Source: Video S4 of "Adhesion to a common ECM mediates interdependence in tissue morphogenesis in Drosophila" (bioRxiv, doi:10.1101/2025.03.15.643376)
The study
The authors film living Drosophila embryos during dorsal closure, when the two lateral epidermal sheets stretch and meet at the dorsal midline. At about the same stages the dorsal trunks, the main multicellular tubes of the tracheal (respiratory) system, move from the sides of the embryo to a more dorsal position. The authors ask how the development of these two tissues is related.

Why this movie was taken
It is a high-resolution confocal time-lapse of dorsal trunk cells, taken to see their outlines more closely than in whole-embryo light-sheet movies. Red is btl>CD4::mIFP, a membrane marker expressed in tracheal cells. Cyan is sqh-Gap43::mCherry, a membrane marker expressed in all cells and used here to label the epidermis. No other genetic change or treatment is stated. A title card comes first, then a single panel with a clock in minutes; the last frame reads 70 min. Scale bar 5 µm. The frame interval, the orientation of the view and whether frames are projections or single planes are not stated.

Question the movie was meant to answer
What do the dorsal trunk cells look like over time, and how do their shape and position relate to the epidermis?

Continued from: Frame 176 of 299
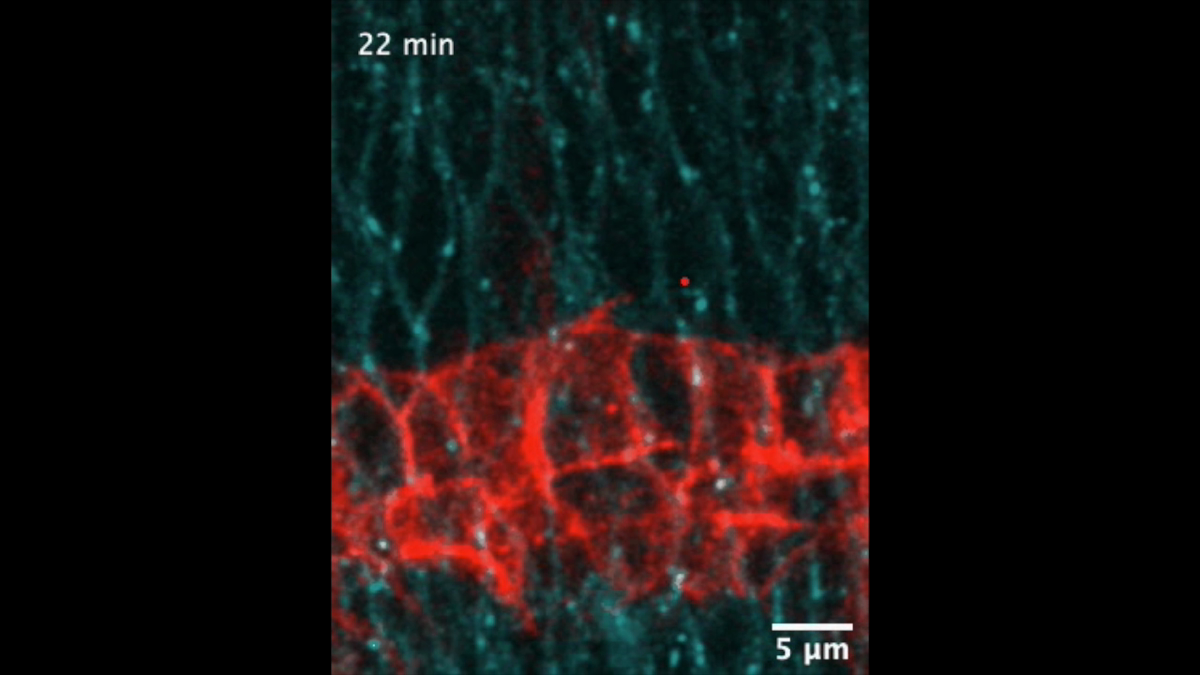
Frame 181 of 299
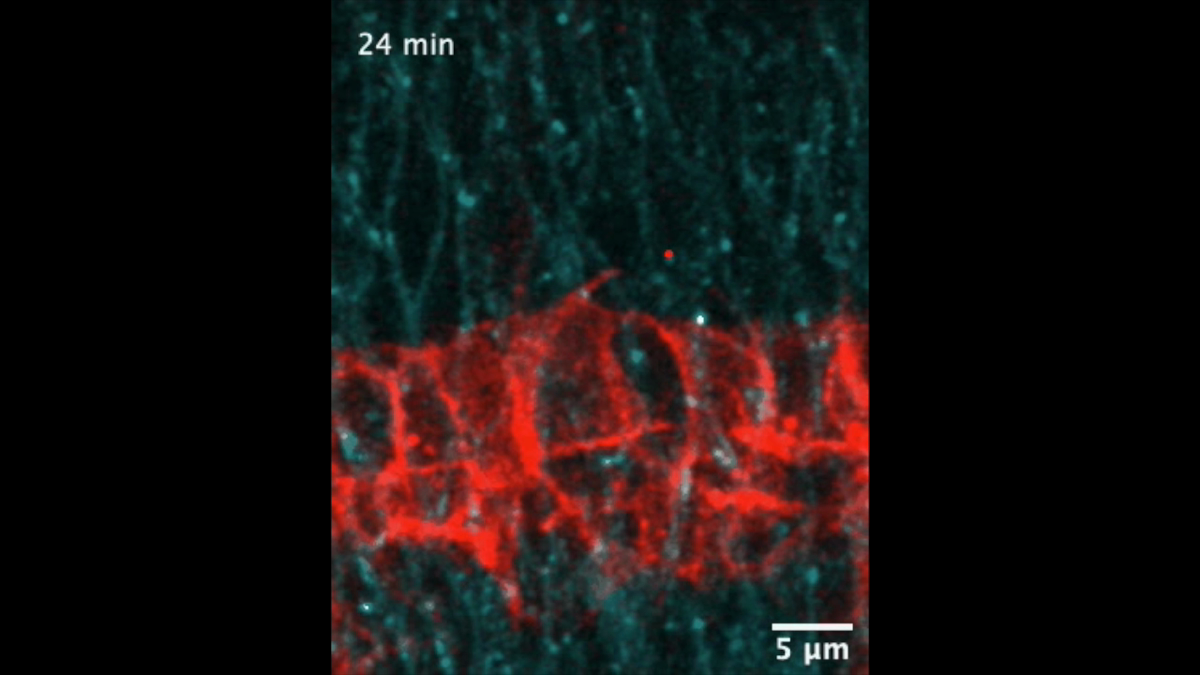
The trunk's dorsal advance now has some local deformation added to it: the cell at the branch base lengthens by nearly 1 µm, its dorsal membrane peaking into a tent, while its rear junction moves about 1 µm. The protrusion has narrowed from a broad-based finger to a slim oblique process, nearly 3 µm long, rising from that peak. This shape would suit traction on an anchored protrusion, but actin pushing from inside would tent the edge too, and no anchor point is visible.

Elsewhere the trunk still moves as a sheet, with front and ventral-side borders shifting about 1.5 µm in two minutes. The Gap43::mCherry vertex ahead of it keeps a similar pace, and both drift slightly sideways together. This supports shared movement, though whole-embryo drift must still contribute.

The fainter epidermal outlines and changed ventral cell borders suggest a small depth change, so I would not read those as junction remodelling.

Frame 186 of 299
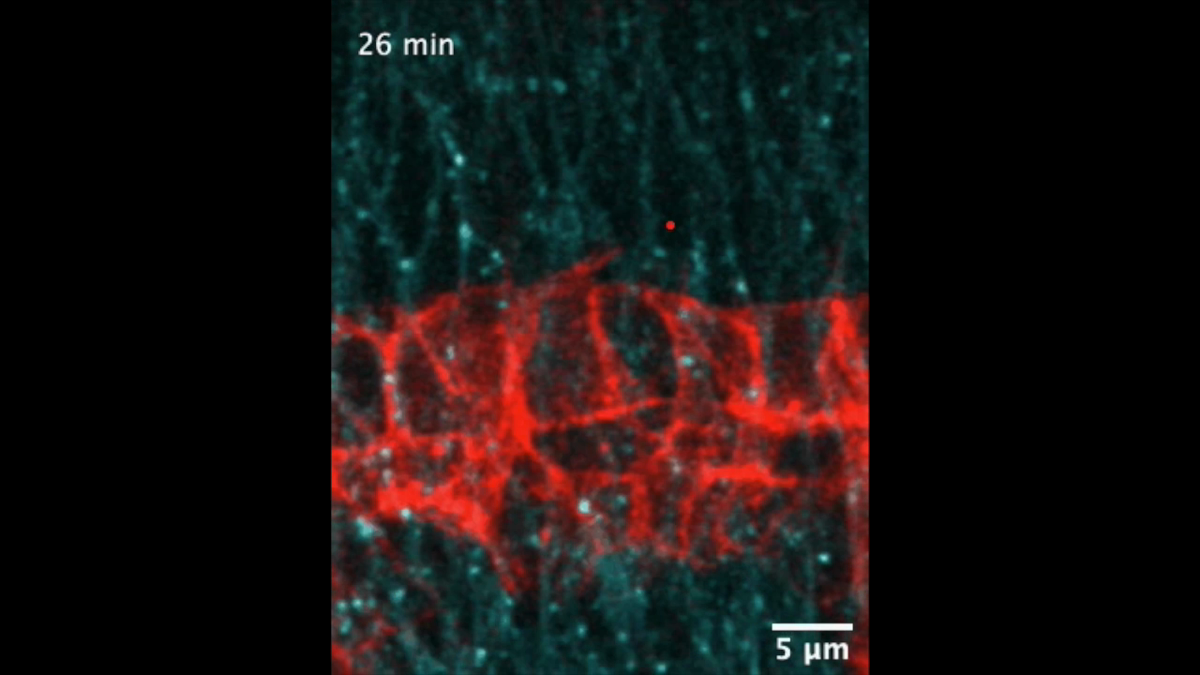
The trunk keeps moving dorsally as a sheet, and its front evens out as neighbouring cells catch up with the cell at the branch base. Inner junctions and ventral-side borders shift about 1.5-2 µm in two minutes, while the front of the cell just beside the branch gains closer to 2.5 µm. The tent seen at 24 min therefore flattens into a broader arch. Cells coupled by adherens junctions would even out such a local bulge, so the tent was probably a passing deformation rather than a sign of one cell leading the sheet.

The protrusion persists at the same angle, but its tip advances only about 1.2 µm, less than the trunk behind it, and its base spreads along the edge. The sheet is thus moving up on the protrusion, which weakens the idea that it tows the trunk, although an anchored tip could still pull. A Gap43::mCherry vertex, probably the same one as before, shifts about 2 µm, so shared movement, with drift included, still fits best.

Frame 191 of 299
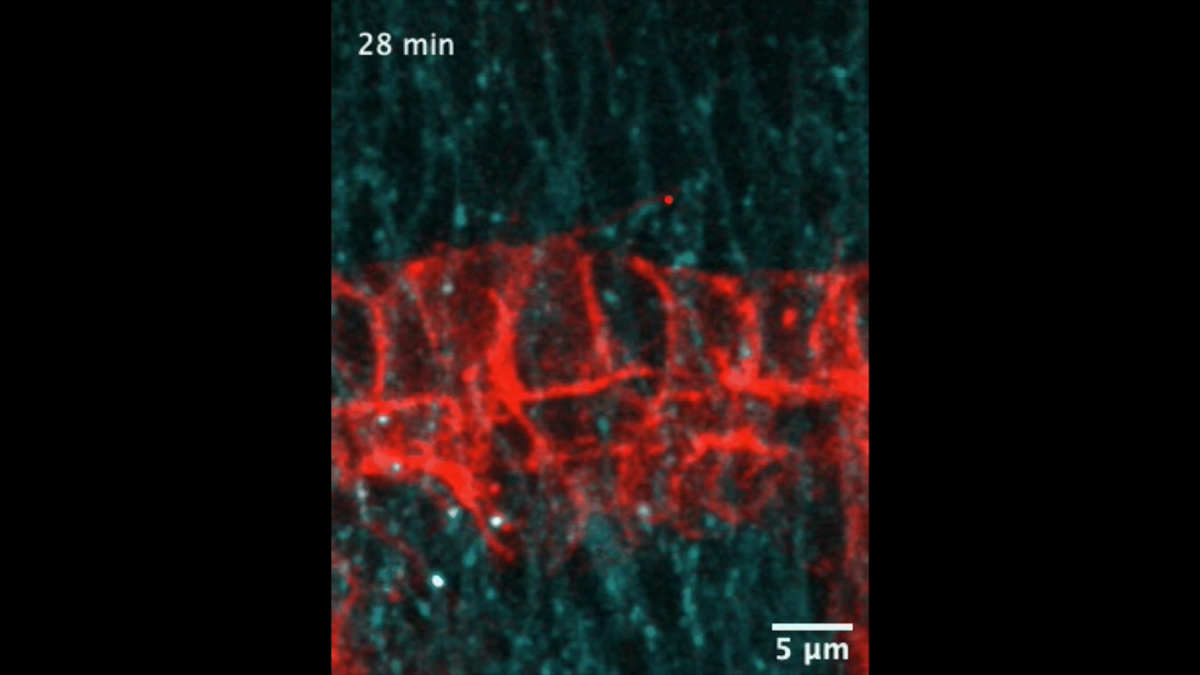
The trunk cell at the branch base now extends a long, thin filopodium. The thick, roughly 3-4 µm finger has been replaced by a fine CD4::mIFP filament about 6 µm long, which ends at the tip marker beneath or beside the epidermal outlines. The visible tip advances over 3 µm dorsally and also sideways along the trunk, outpacing the sheet. Bundled actin probably elongated within it, although a faint distal part may already have existed at 26 min. That corrects my last note: the tip's apparent lag may have reflected an unseen end, so it is weak evidence against towing.

The trunk still advances as a sheet. Inner junctions and ventral-side borders shift about 1.5-2 µm and the front about 2-2.8 µm, so the dorsal cells lengthen slightly. A Gap43::mCherry patch ahead moves about 2 µm, again consistent with shared movement plus drift. The filament looks straight, as a taut tether would, but so does any stiff filopodium; attachment remains unproven.

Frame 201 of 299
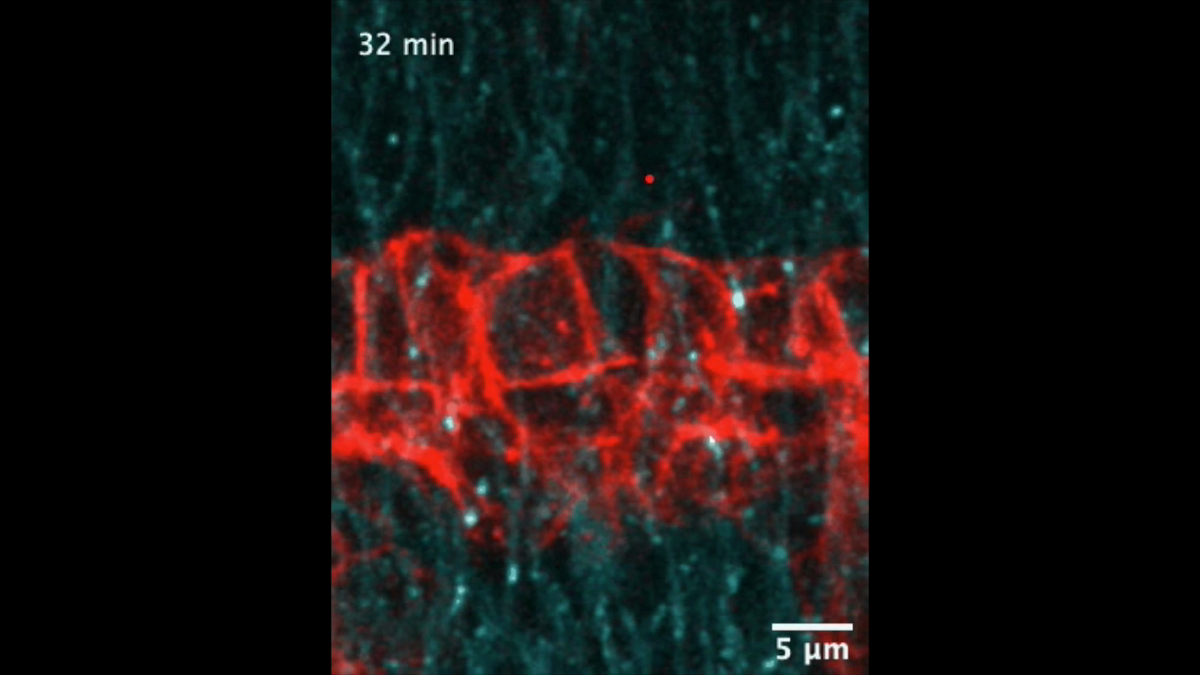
The trunk's dorsal advance slows sharply: inner junctions and ventral-side borders shift only about 0.7 µm by 30 min and then almost stop, while the tissue moves about 1 µm sideways. The Gap43::mCherry pattern ahead also slows, to about 0.5 µm per two minutes, and shifts sideways equally, so the two tissues still move together. Coupling, a common driver or movement of the whole embryo would all give this.

The branch-base cell no longer shows its long filopodium, but its corner stays protrusive. At 30 min a stub between 1 and 2 µm long stands where this cell meets a dimly labelled neighbour, and by 32 min the stub is thinner and fainter. At 32 min a faint CD4::mIFP filament about 5 µm long also rises from near the dim cell's far corner, so a second cell contact probably makes protrusions too. The first filament may have retracted or collapsed, or its distal part may be out of focus, since sharper, rounder cell outlines suggest a depth change.

Loss of a towing filament could slow the trunk, but the epidermis slowing too argues for a shared cause. Neighbouring dorsal edges have gained only about 1 µm, without obvious recoil.

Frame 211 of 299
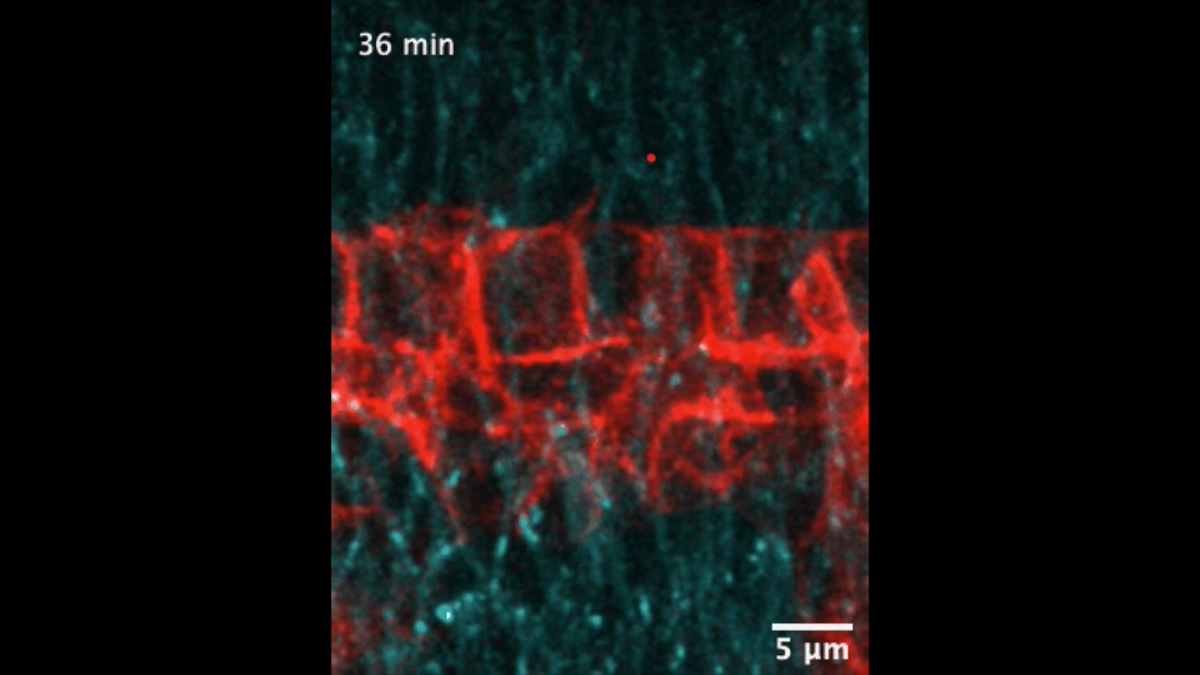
The trunk resumes its dorsal advance as a coherent sheet. Its inner junctions, ventral-side borders and the cell front beside the protrusion move about 1-1.5 µm in 4 min. The Gap43::mCherry pattern ahead of the trunk and that on its ventral side move the same way by about 2 µm, so although single outlines are faint, the surrounding tissue still roughly keeps step.

The protrusion lengthens again where two trunk cells meet dorsally, at the site of the stub and so on the same corner of the branch-base cell beside the dim neighbour: a thin, curved CD4::mIFP finger at 34 min, then a straighter, thicker one nearly 3 µm long at 36 min, pointing toward the tip marker but ending well short of it. The site has therefore stayed protrusive, probably through renewed actin growth, unless more of a persistent process has come back into focus. Its growth as the trunk speeds up fits traction but cannot establish it. A second, shorter spike stands on the trunk front beyond the dim cell at 34 min.

The domed dorsal edges at 34 min become almost level by 36 min, with the cell corners squaring off. Tension along the coupled front could do this, but so could a depth change, as the brighter ventral Gap43::mCherry signal suggests.

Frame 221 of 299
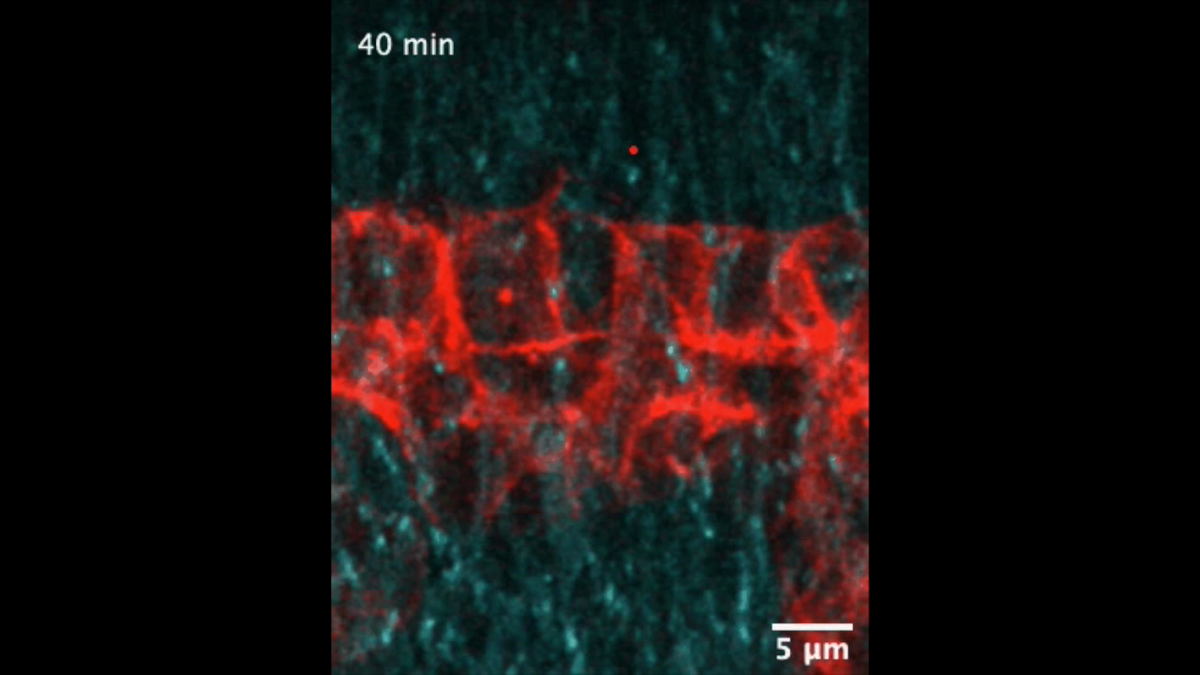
The trunk's dorsal advance slows again while one site on its front stays protrusive. By 38 min the CD4::mIFP-labelled finger where two trunk cells meet lengthens from nearly 3 to about 4.5 µm, although the inner junctions and front barely move dorsally. By 40 min it is back to nearly 3 µm, with a broader base. The finger therefore grew without speeding up the trunk, which weakens the link I drew between its growth and faster movement.

In that second step the cell behind the finger moves its front about 1 µm dorsally while its inner junction moves about 0.5 µm, so the cell lengthens slightly and the front tilts. Retraction against an anchored tip could do this, as could local actin-driven spreading or a depth change.

The whole trunk also shifts more than 1.5 µm sideways, and the Gap43::mCherry pattern around it shifts the same way by nearly as much, so this part is probably movement of the whole embryo. To 38 min the pattern ahead hardly moves dorsally, like the trunk. The marker stays about 4 µm from the finger, so it may follow a fainter filament or an epidermal point rather than this tip.

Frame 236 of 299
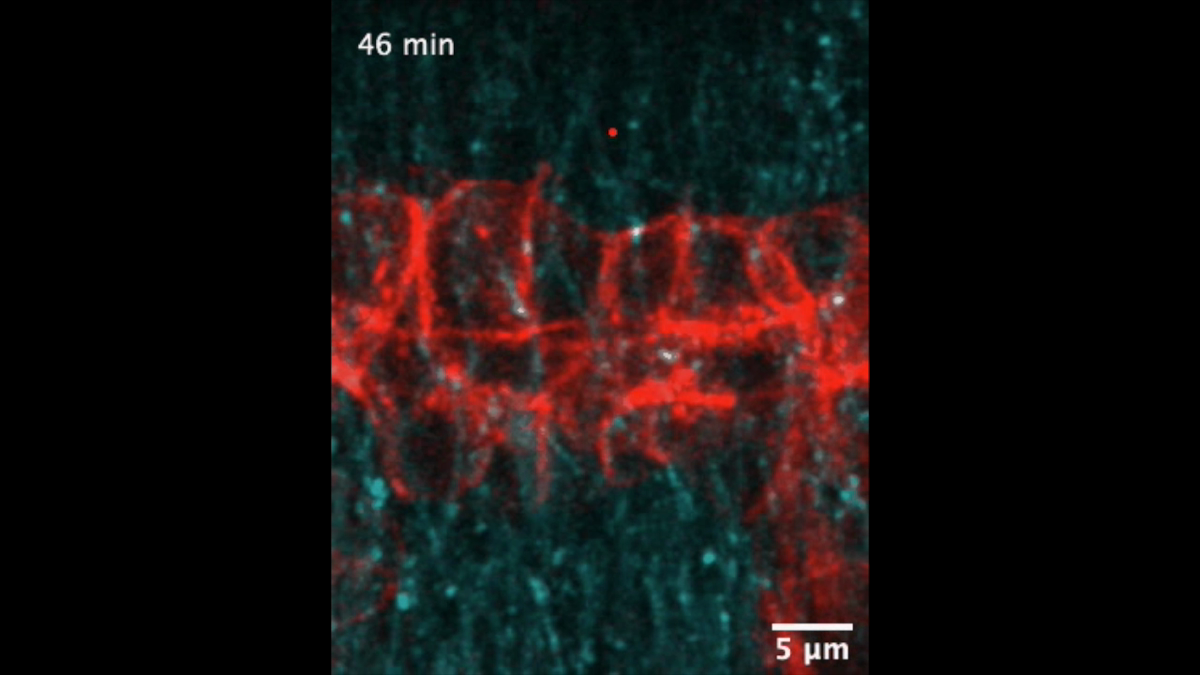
The trunk cell behind the finger, the same cell that stood at the branch base earlier, pushes its dorsal surface out almost to the fingertip. Over 6 min its front advances nearly 2 µm but its inner border only about 1 µm, so the cell lengthens from roughly 8.3 to 9.3 µm and domes, most clearly by 44 min. The fingertip advances only about 0.3 µm, leaving a stub about 1 µm long in line with the border to the dim neighbour. A cell drawing itself up to an anchored tip would look like this, as would actin-driven spreading while the finger retracts. At 42 min a faint process also stands above the dim cell's far corner.

The two bright inner lines, which I called inner junctions, are probably apical membranes lining the lumen. Their spacing stays near 4 µm, so the cell is extending basally rather than the tube widening.

The dim cell's faint edge does not advance and now forms a notch, while cells beyond gain under 1 µm. The front is therefore no longer level, although low signal may hide part of that cell. Single Gap43::mCherry outlines are indistinct, so epidermal attachment cannot be tested, but the pattern ventral to the trunk creeps dorsally by about 1.4 µm, much like the trunk.

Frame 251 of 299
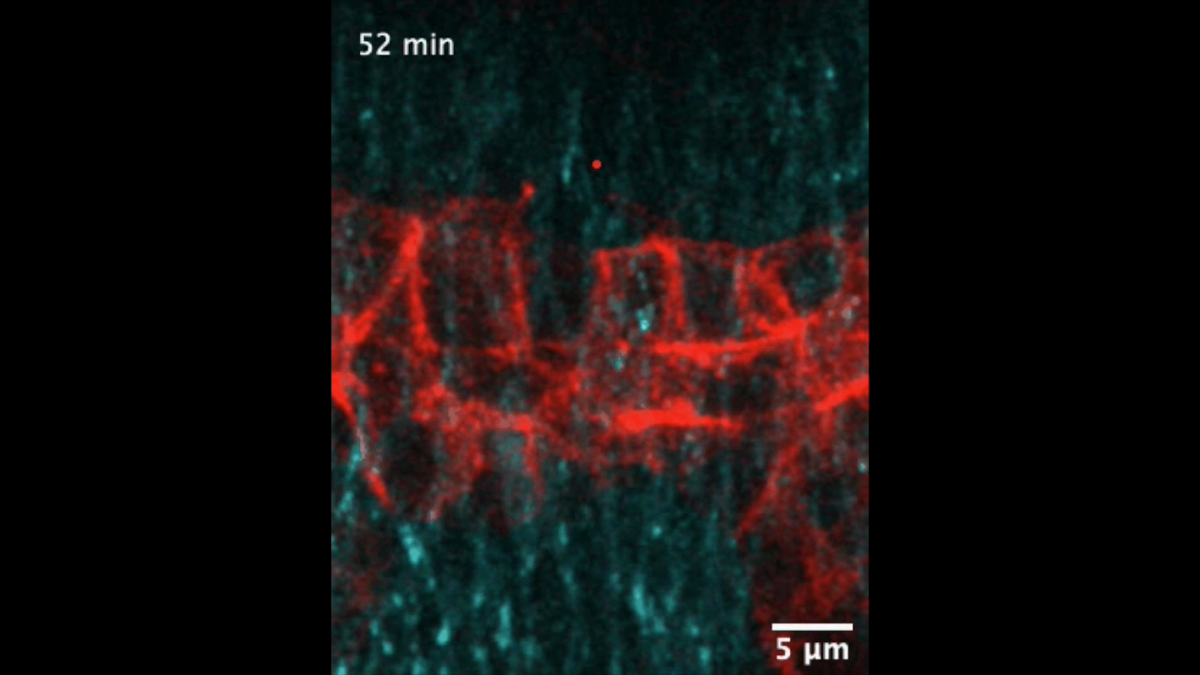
The trunk reverses slightly instead of advancing: between 46 and 52 min its apical lines, its fingertip and much of its dorsal front all shift about 1-2 µm ventrally. The domed cell keeps its length of about 9 µm and the apical spacing barely changes, so this is whole-tissue displacement rather than cells recoiling. The Gap43::mCherry pattern also moves back, by about 1 µm ventral to the trunk and roughly 1-2 µm ahead of it, so trunk and surroundings reverse together, probably through embryo movement or drift.

Meanwhile, a second site becomes conspicuous. Where two trunk cells meet beyond the notch, a short process at 46-48 min becomes a straight CD4::mIFP filopodium nearly 5 µm long at 50 min, ending about 1 µm short of the marker, and only a faint oblique trace of similar length remains at 52 min. Rapid actin-bundle growth and retraction would fit, as would focus crossing a longer-lived filament; the persisting trace favours focus for at least part of the change. The first finger persists beside the domed cell, with a small rounded tip by 52 min. The marker now lies between the two protrusions, so it cannot be assigned to either tip.

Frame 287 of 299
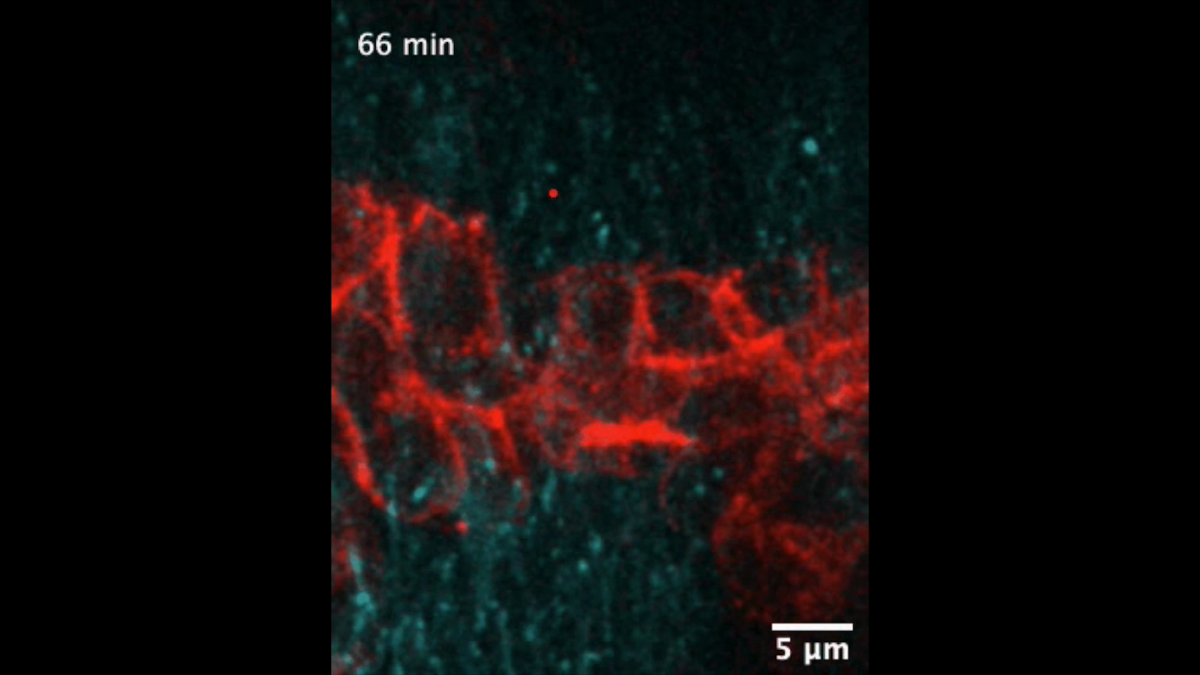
The trunk has stopped making net dorsal progress. Its front and ventral apical line change little until 58 min, then slip about 1-1.5 µm ventrally by 66 min, most of it by 64 min, while the tissue also moves about 2 µm sideways. The Gap43::mCherry speckles slip ventrally and sideways in the same directions from 58 to 64 min, although they are too sparse for a reliable distance, so part of this is probably embryo movement or drift. Cells beyond the notch shorten by nearly 1 µm, whereas the domed cell stays further dorsal, so the front becomes more stepped. Shared motion does not explain this unevenness; local relaxation or tilting of the tissue could.

Exploration also wanes: beyond the notch the oblique filament is about 5 µm long but faint at 54 min, a shorter trace at 56 min and gone by 58 min, and the finger beside the domed cell persists to 64 min before shrinking to a corner at 66 min, probably by retraction.

The dorsal apical line under the domed cell fades while ventral cells gain rounded outlines, which suggests a change in depth rather than lumen closure. A broader tracheal mass ventral to the trunk, probably a transverse connective, is now plain. The marker keeps its lead without a visible filament, so it is weak evidence for following any particular tip.

